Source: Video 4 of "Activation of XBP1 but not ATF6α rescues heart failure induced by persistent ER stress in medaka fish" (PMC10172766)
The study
The authors disrupt the AXER gene in medaka with TALENs, aiming to lower ATP in the ER lumen and burden the fish with ER stress from fertilization. They examine embryonic development and circulation, and test what constitutively active forms of the transcription factors XBP1 and ATF6α do in these fish.

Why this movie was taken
It belongs to a series recording the caudal vein above the yolk in AXER +/+ and AXER −/− medaka at 5, 6, 7, 8 and 9 days post-fertilization (dpf). This one is the AXER +/+ (unmutated) control; by its place in the series it is 8 dpf, though no age is printed in the frames. Single panel, colour transmitted-light view from a stereomicroscope; no fluorescent marker is described for this recording. Red blood cells serve as the natural indicator of flow. The methods give 10 s recordings for this vein; the frame interval of this 30-frame file is not stated. Scale bar 75 µm.

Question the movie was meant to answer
Is there blood flow in the caudal vein above the yolk of an AXER +/+ fish at this age, and what is it like?

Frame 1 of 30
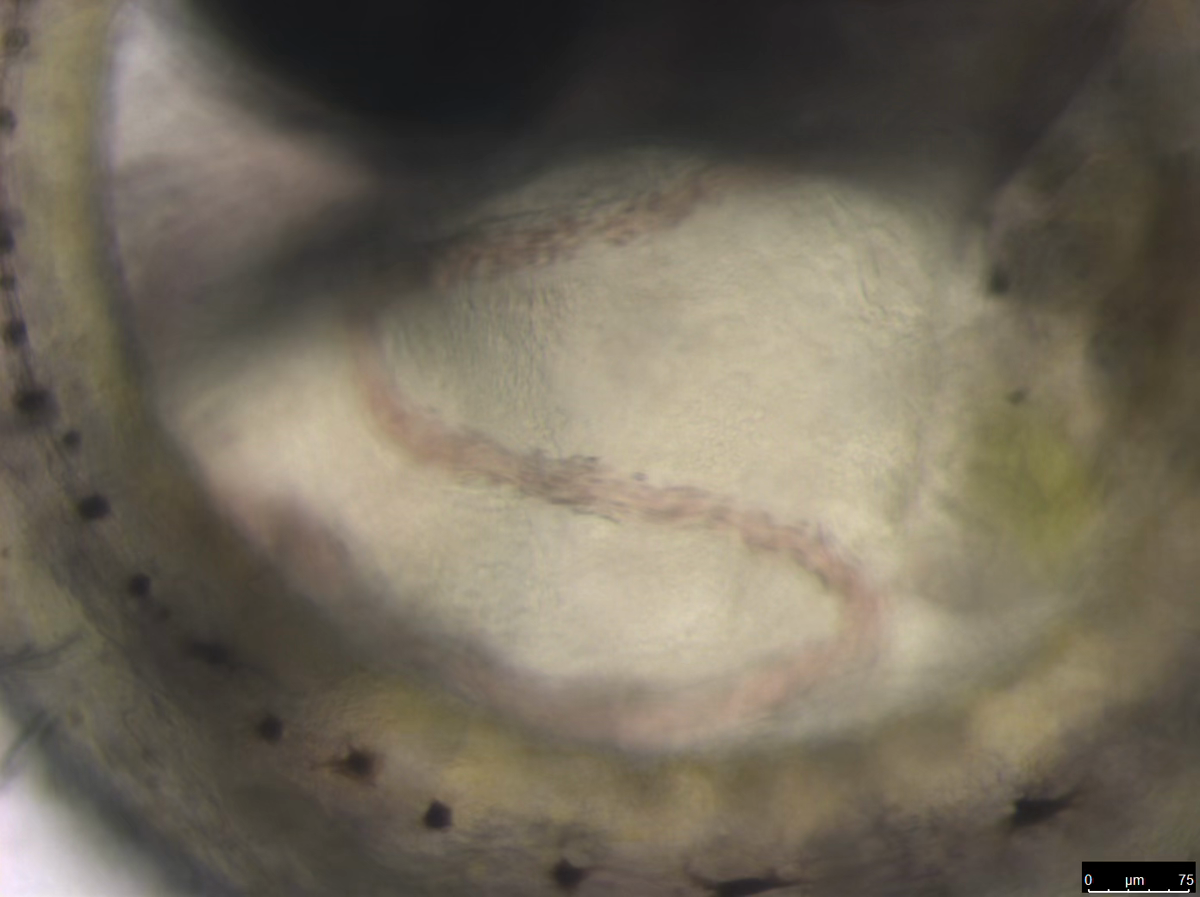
The unmutated medaka embryo lies curled around its yolk, with the body wall and its dark melanophores forming the rim and the heavily pigmented mass at the top probably being the head and eye. Over the pale yolk runs a winding vein, the vessel the authors call the caudal vein. In medaka, such a yolk vein carries blood from the trunk and tail back toward the heart's inflow; the heart drives the circuit, and an endothelial tube spread thinly over the yolk also lets blood exchange gas and collect nutrients. Haemoglobin makes the red cells their own flow tracer.

AXER imports ATP into the ER in exchange for ADP, feeding chaperones such as BiP. The study asks whether losing it, and so stressing the ER, compromises development and circulation; this fish supplies the normal reference.

At this moment the vein is open and well stocked: reddish cells fill a continuous, fairly even column through its bends, with grainy cell outlines lying along the vessel axis in the focused stretch. I see no obvious empty gap or local swelling from pooled cells, and their colour shows that haemoglobin is being made. The blurred reddish patches along the yolk margin are probably blood out of focus. One still cannot establish flow or its direction; cell displacement in later frames must.

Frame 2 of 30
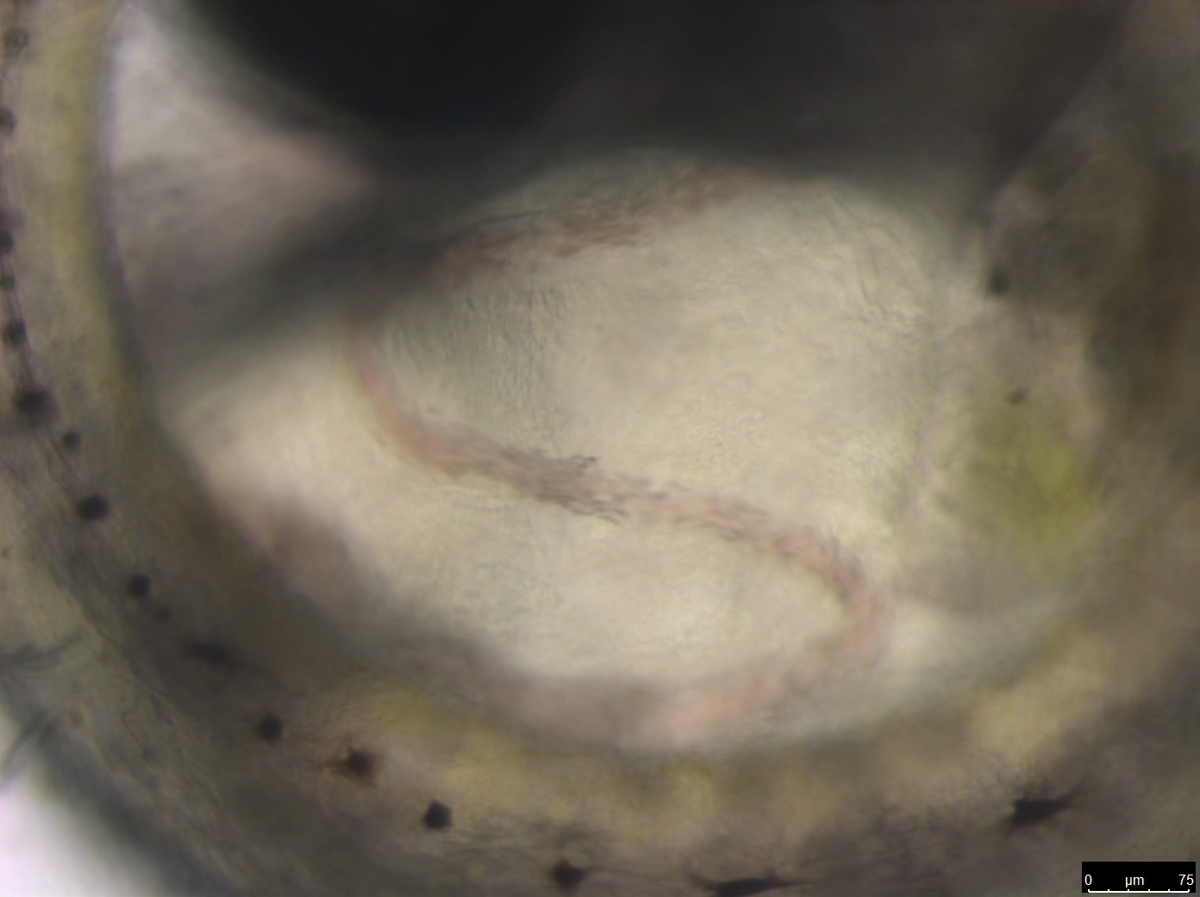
Blood is moving through the vein, away from the head: the red-cell pattern slides about 45 µm in one frame interval, from the stretch nearest the head, round the bend beside it and toward the far bend. The vessel's course, the pigment cells and the fine texture of the yolk surface stay put. That rules out a shift of the whole embryo and shows transport inside an open tube. The blurred limb beyond the far bend, along the yolk margin, advances by a similar amount, so one stream runs through the visible course. In the stretch nearest the head, separate grainy cells give way to smoother streaks along the vessel axis, as expected if cells travel appreciably during one exposure, though focus or cell packing could contribute.

The column stays continuous and similar in width, so cells leaving are evidently being replaced. Absolute speed needs the frame interval, which is not stated. One correction: some dark, jagged outlines along the vein's edge keep their place, so they are probably wall-associated or pigment cells rather than circulating red cells.

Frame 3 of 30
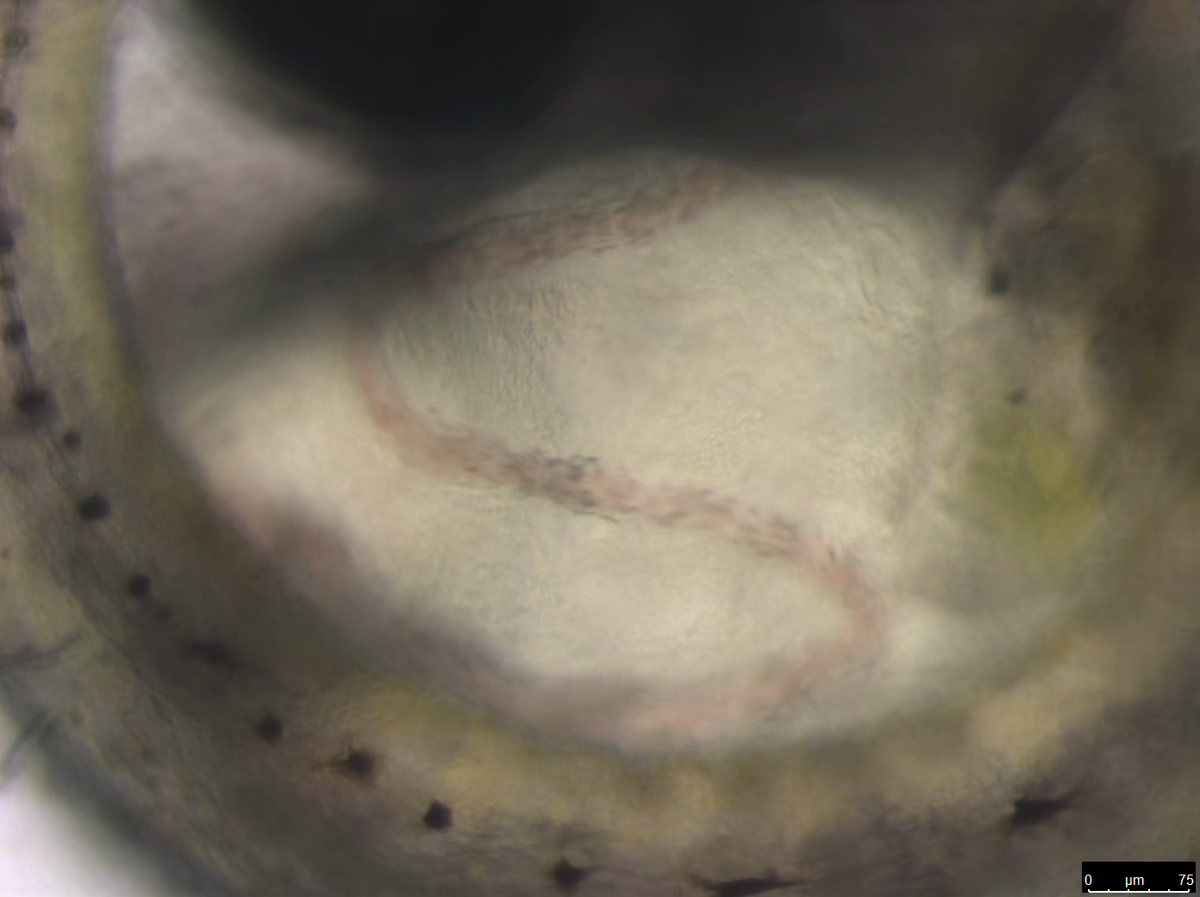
The red cells keep moving through, again toward the far bend and by about 42 µm, while the vessel's course and the surrounding yolk texture stay fixed. Two successive shifts in the same direction make a single jolt unlikely and point to sustained perfusion. In the middle stretch, red cells now show shorter, more distinct outlines than the smeared streaks just before. Slower movement during this exposure would do this, but the shift is only slightly smaller than the last one, so cell depth or packing may matter as much. Three frames cannot establish a pulse.

The stretch nearest the head now looks more evenly filled with red cells, so local cell density probably fluctuates as blood passes. The column shows no lasting gap or pooling, and its width holds, consistent with inflow matching outflow. Jagged outlines along both edges of the middle stretch again keep their place, supporting the earlier reading that they belong to the wall or to adjacent cells.

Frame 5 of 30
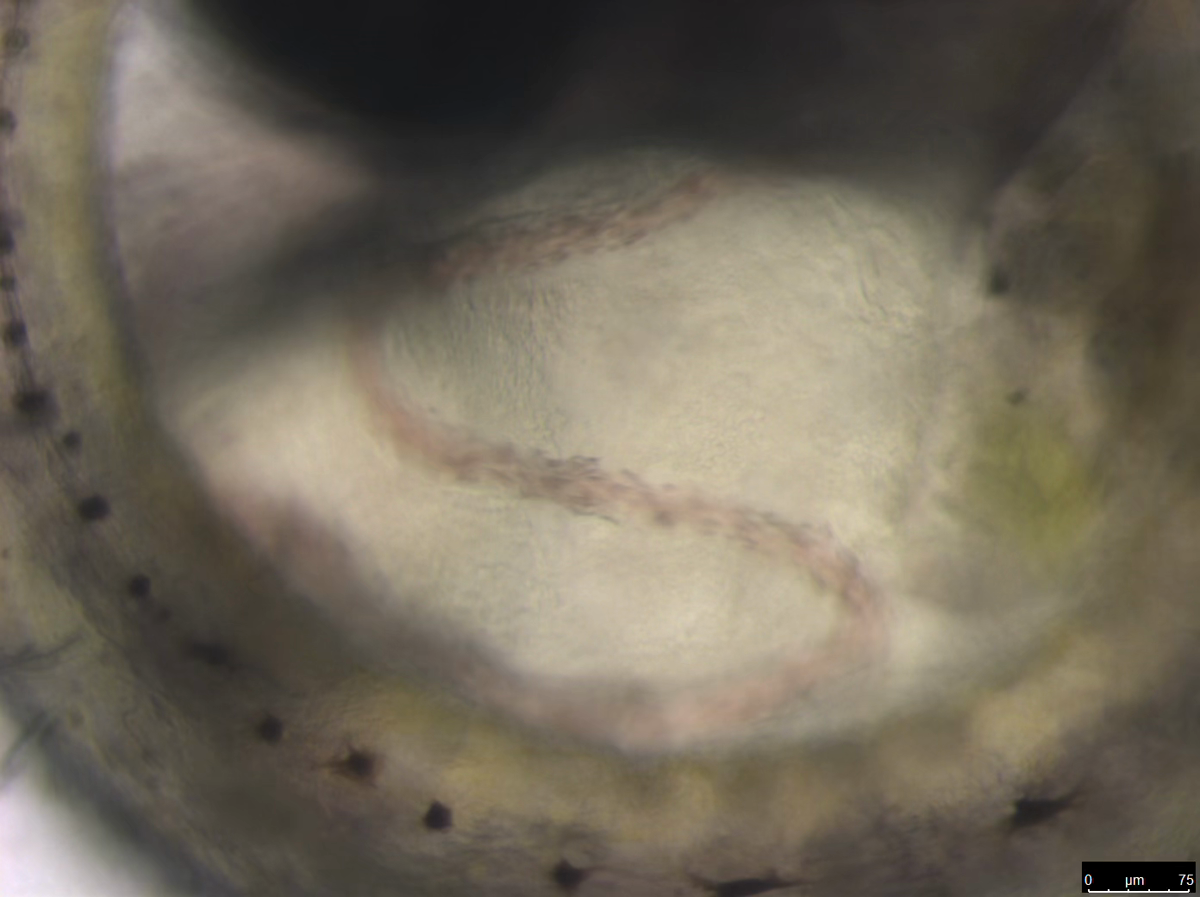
Red cells keep travelling toward the far bend, now in a more uneven stream and a little more slowly: the pattern advances just under 40 µm at each of the two steps, while the yolk texture and pigment cells stay fixed. In the middle stretch and the bend beyond it, darker clusters of cells alternate with paler patches, probably where plasma or fewer overlapping cells fill the lumen. No cluster persists in place as a plug would, so this looks like passing variation in cell density rather than obstruction.

The vein is roughly 30 µm wide by the scale bar, enough for several red cells side by side. Fish red cells are typically nucleated ovals, and the short outlines here mostly lie along the vessel axis, as expected for cells aligned by shear. Cells near the centre probably outrun those near the wall, which would help scramble the pattern between frames. The smaller steps could be the slow part of a heartbeat, but four intervals are too few to show a rhythm.

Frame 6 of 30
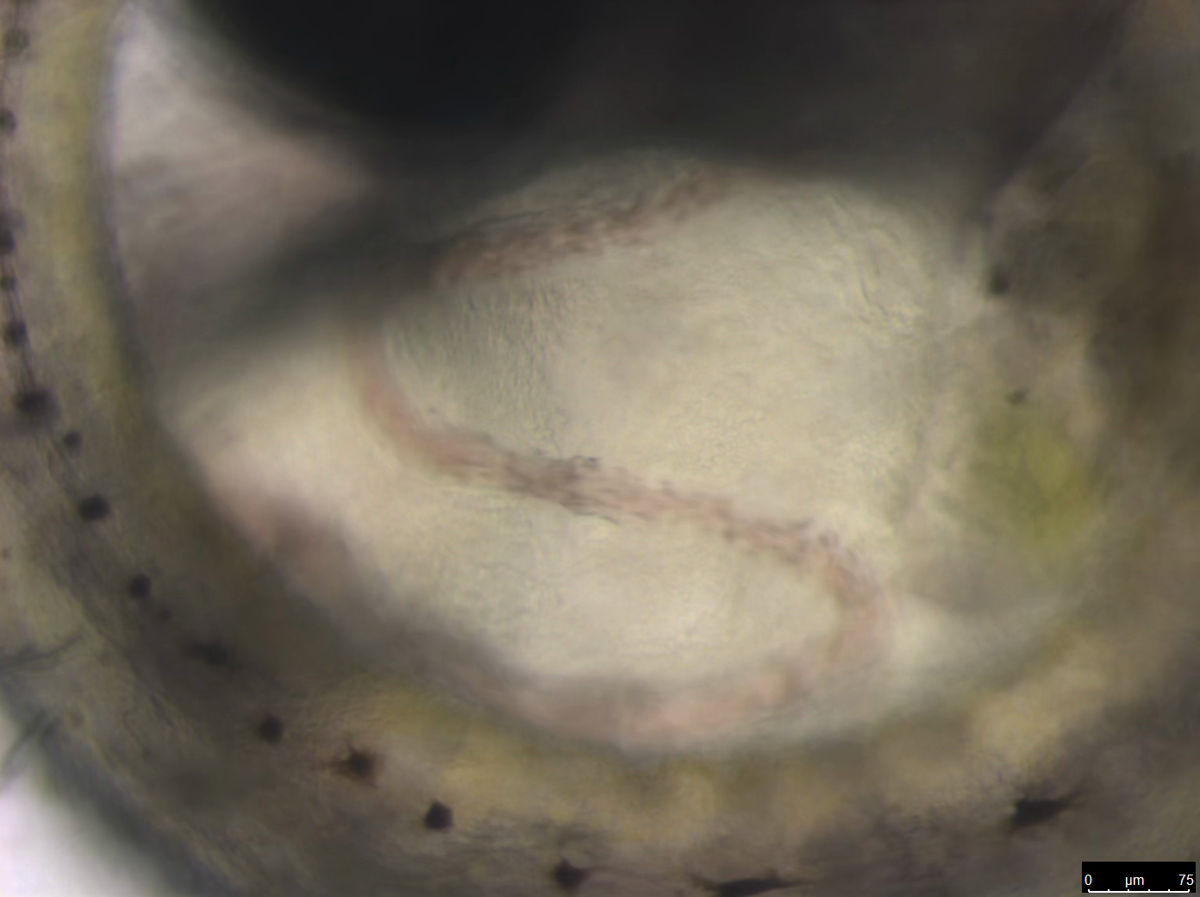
Flow continues without interruption and quickens: the dark cluster in the middle stretch is carried about 50 µm toward the far bend, and the rest of the pattern advances with it, the largest step so far. Red cells now fill the middle stretch more evenly and blur into lengthwise streaks near its start, as faster movement would produce. The cluster's travel shows that it was a passing group of cells and not a plug. The jagged outlines along the wall again hold their place.

The red-cell column keeps its width, with no visible swelling or collapse. A vein that receives blood after it has crossed smaller vessels would be expected to have a damped pulse, so the heartbeat should show more as changes in cell speed than in calibre. The slower steps before this faster one would fit, though no rhythm can be claimed yet. The blurred reddish band along the yolk margin joins the vein's last bend and carries blood onward at a similar pace, so it is the same vessel continuing out of focus.

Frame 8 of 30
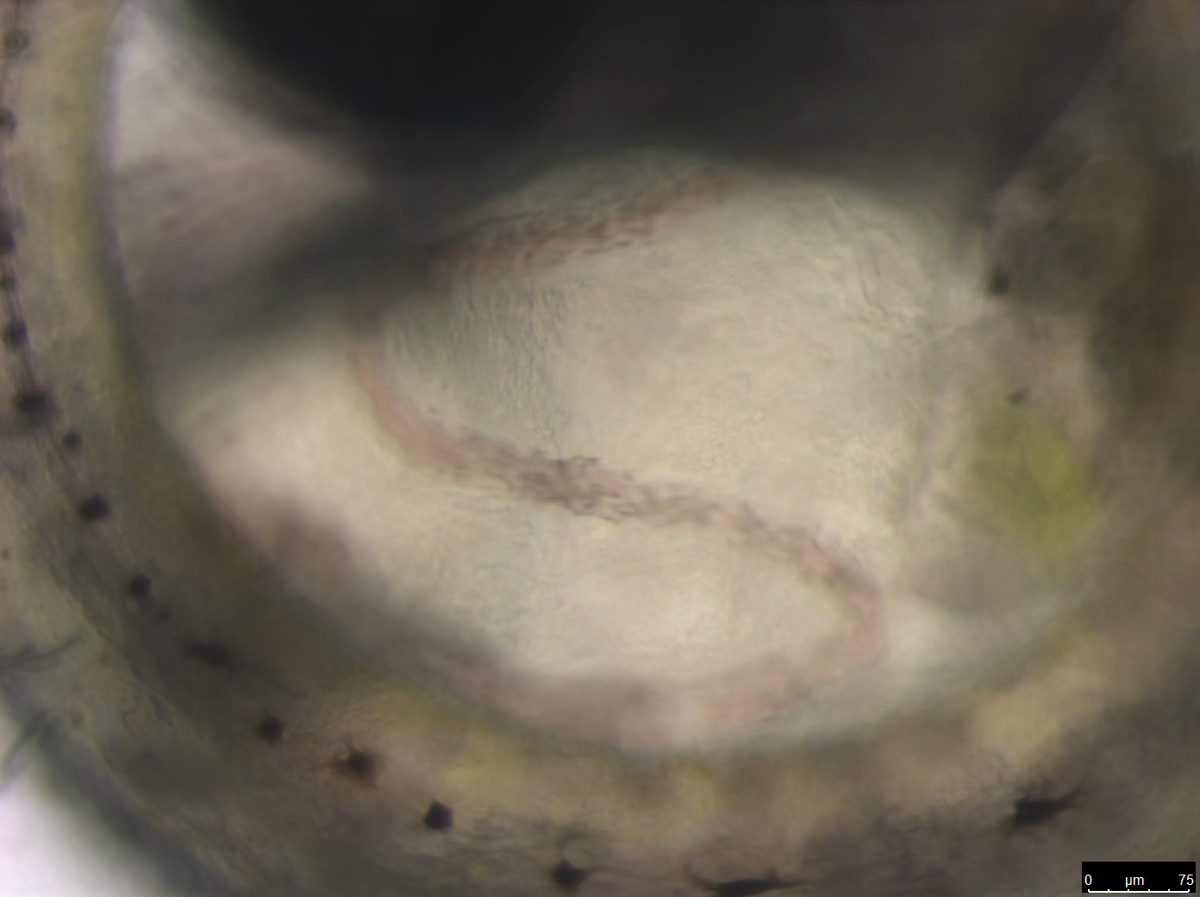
Red cells keep streaming toward the far bend, about 45 µm per interval, and their packing differs along the vein. One frame after the last note, cells in the middle stretch smear into lengthwise streaks while a dense group enters the far bend. By the current frame the middle stretch is more fully loaded with short, darker cell outlines, and a dense group again lies at the entry to the bend. At this pace the first group must have moved on, so the second is probably the next to arrive. That fits continuous delivery rather than cells settling or sticking.

The column at the bend does not narrow as these groups pass, so the changes are in cell loading more than in calibre. The wall itself is not resolved; what can be judged is the red-cell column, and red cells in small vessels tend to drift away from the wall, so the lumen is probably somewhat wider. Changes in streaking still show no dependable pulse.

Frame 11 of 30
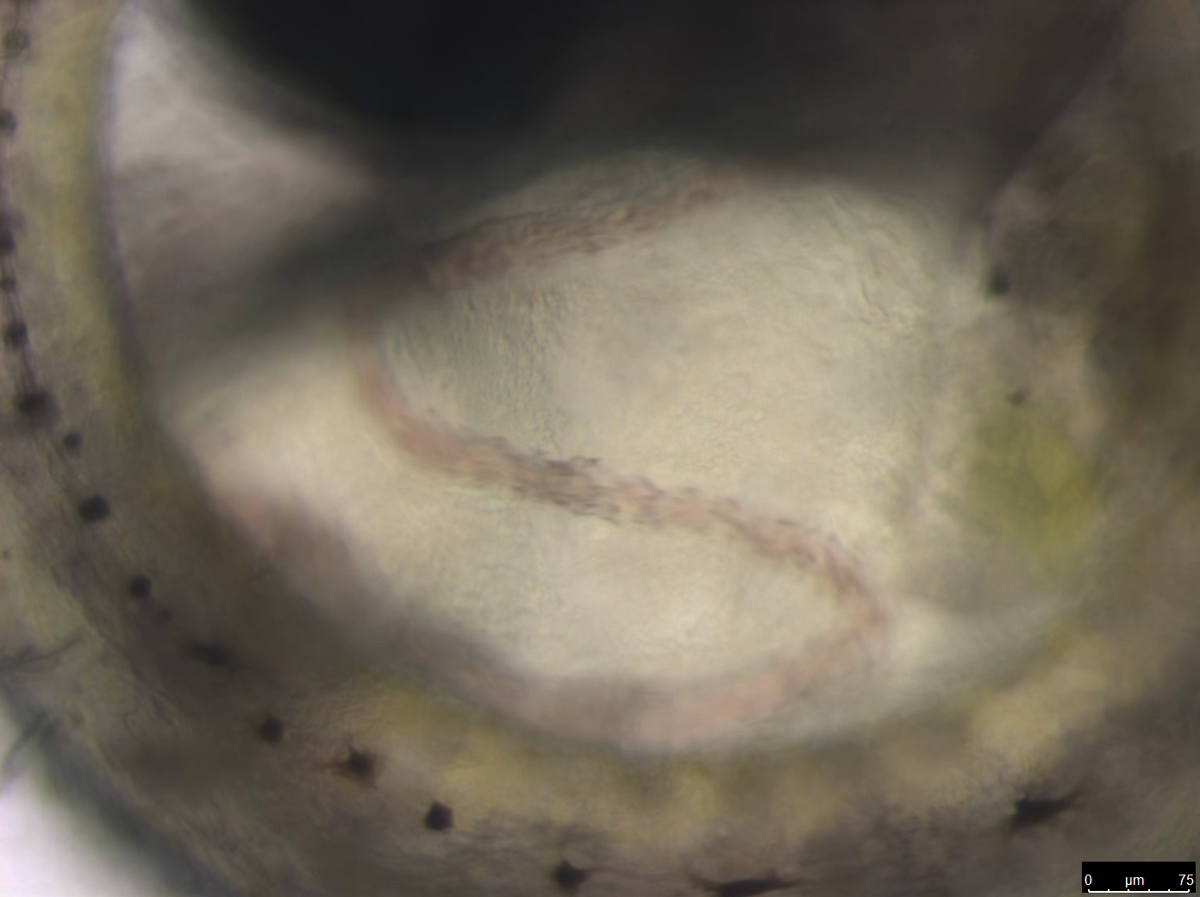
Red cells keep crossing the vein toward the far bend, and the dense loading has moved with them: over these three frames the middle stretch becomes paler and patchier, while cells crowd in the next stretch downstream, on the approach to the far bend. The pattern advances about 42 to 49 µm at each step and the vessel's path is unchanged, so these shifts are uneven cell loading in a moving stream rather than the vein tightening.

Beside the head, a blurred reddish area brightens and loses redness at this frame, as it did at frames 3 and 7. A beat about every four frames, with blood colour lost at each, is probably the heart emptying out of focus, although the chambers are not resolved.

Against the turnover in the vein, a dark, jagged patch at the start of the middle stretch persists in every frame. Some of the darkness I had attributed to dense red cells there is therefore probably a stationary pigment cell or wall structure overlying the vein. Blood passes it without visible pile-up on either side, so it does not obstruct flow.

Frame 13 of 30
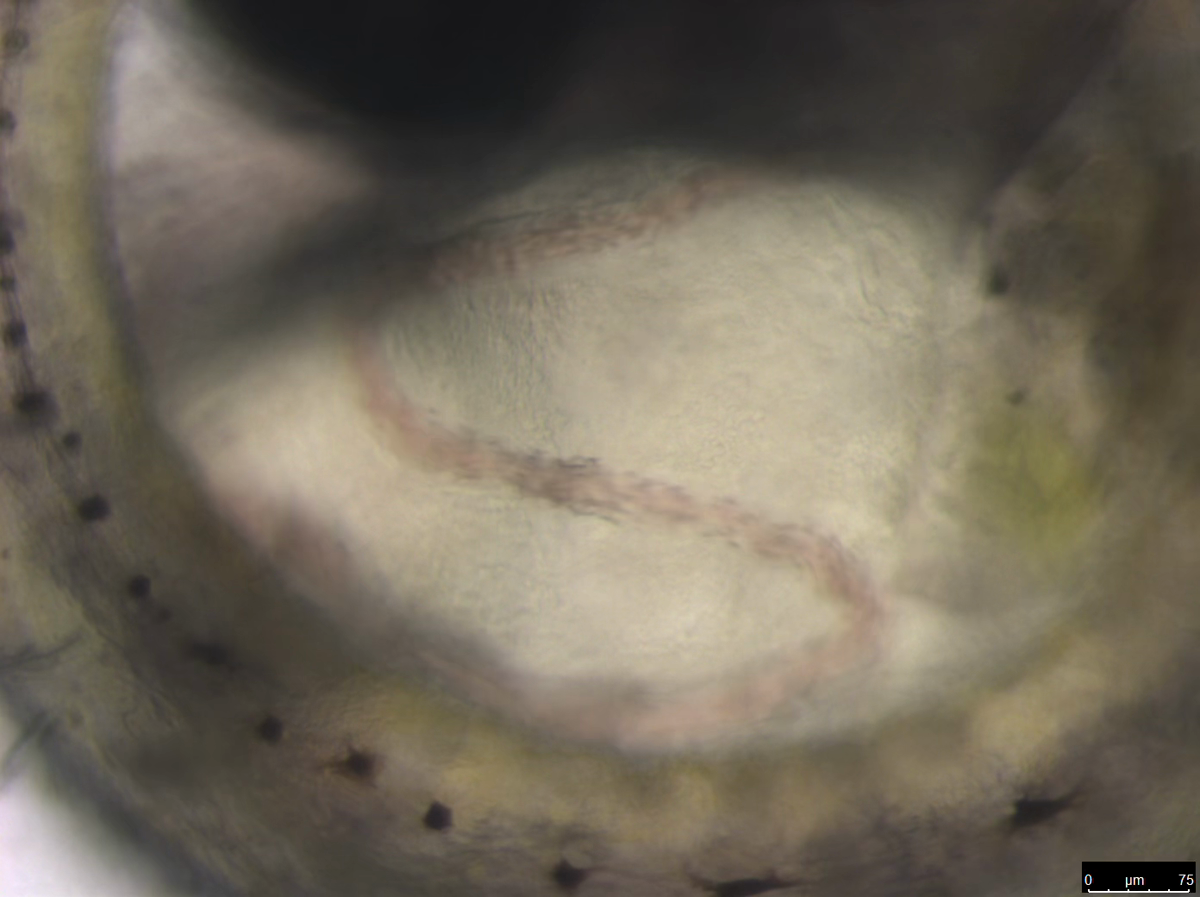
Red cells are still being carried toward the far bend, with no sign of a stall, though the steps are shorter, about 40 µm each. The vessel's course and the dark patch on it stay put. The blurred area that is probably the heart dims and reddens again, so this slower pair of steps may belong to the part of the beat in which it refills. The middle stretch pales, then partly refills, and the approach to the far bend carries fewer cells than before. The column there is paler but not narrower, which fits intermittent plasma-rich stretches better than a constriction.

The bend nearest the head stays smooth in all three frames while the neighbouring middle stretch stays grainy. That contrast probably reflects depth on the curved yolk, because cells advance by similar amounts in both. Sharpness is therefore a weaker guide to cell speed than I suggested earlier.

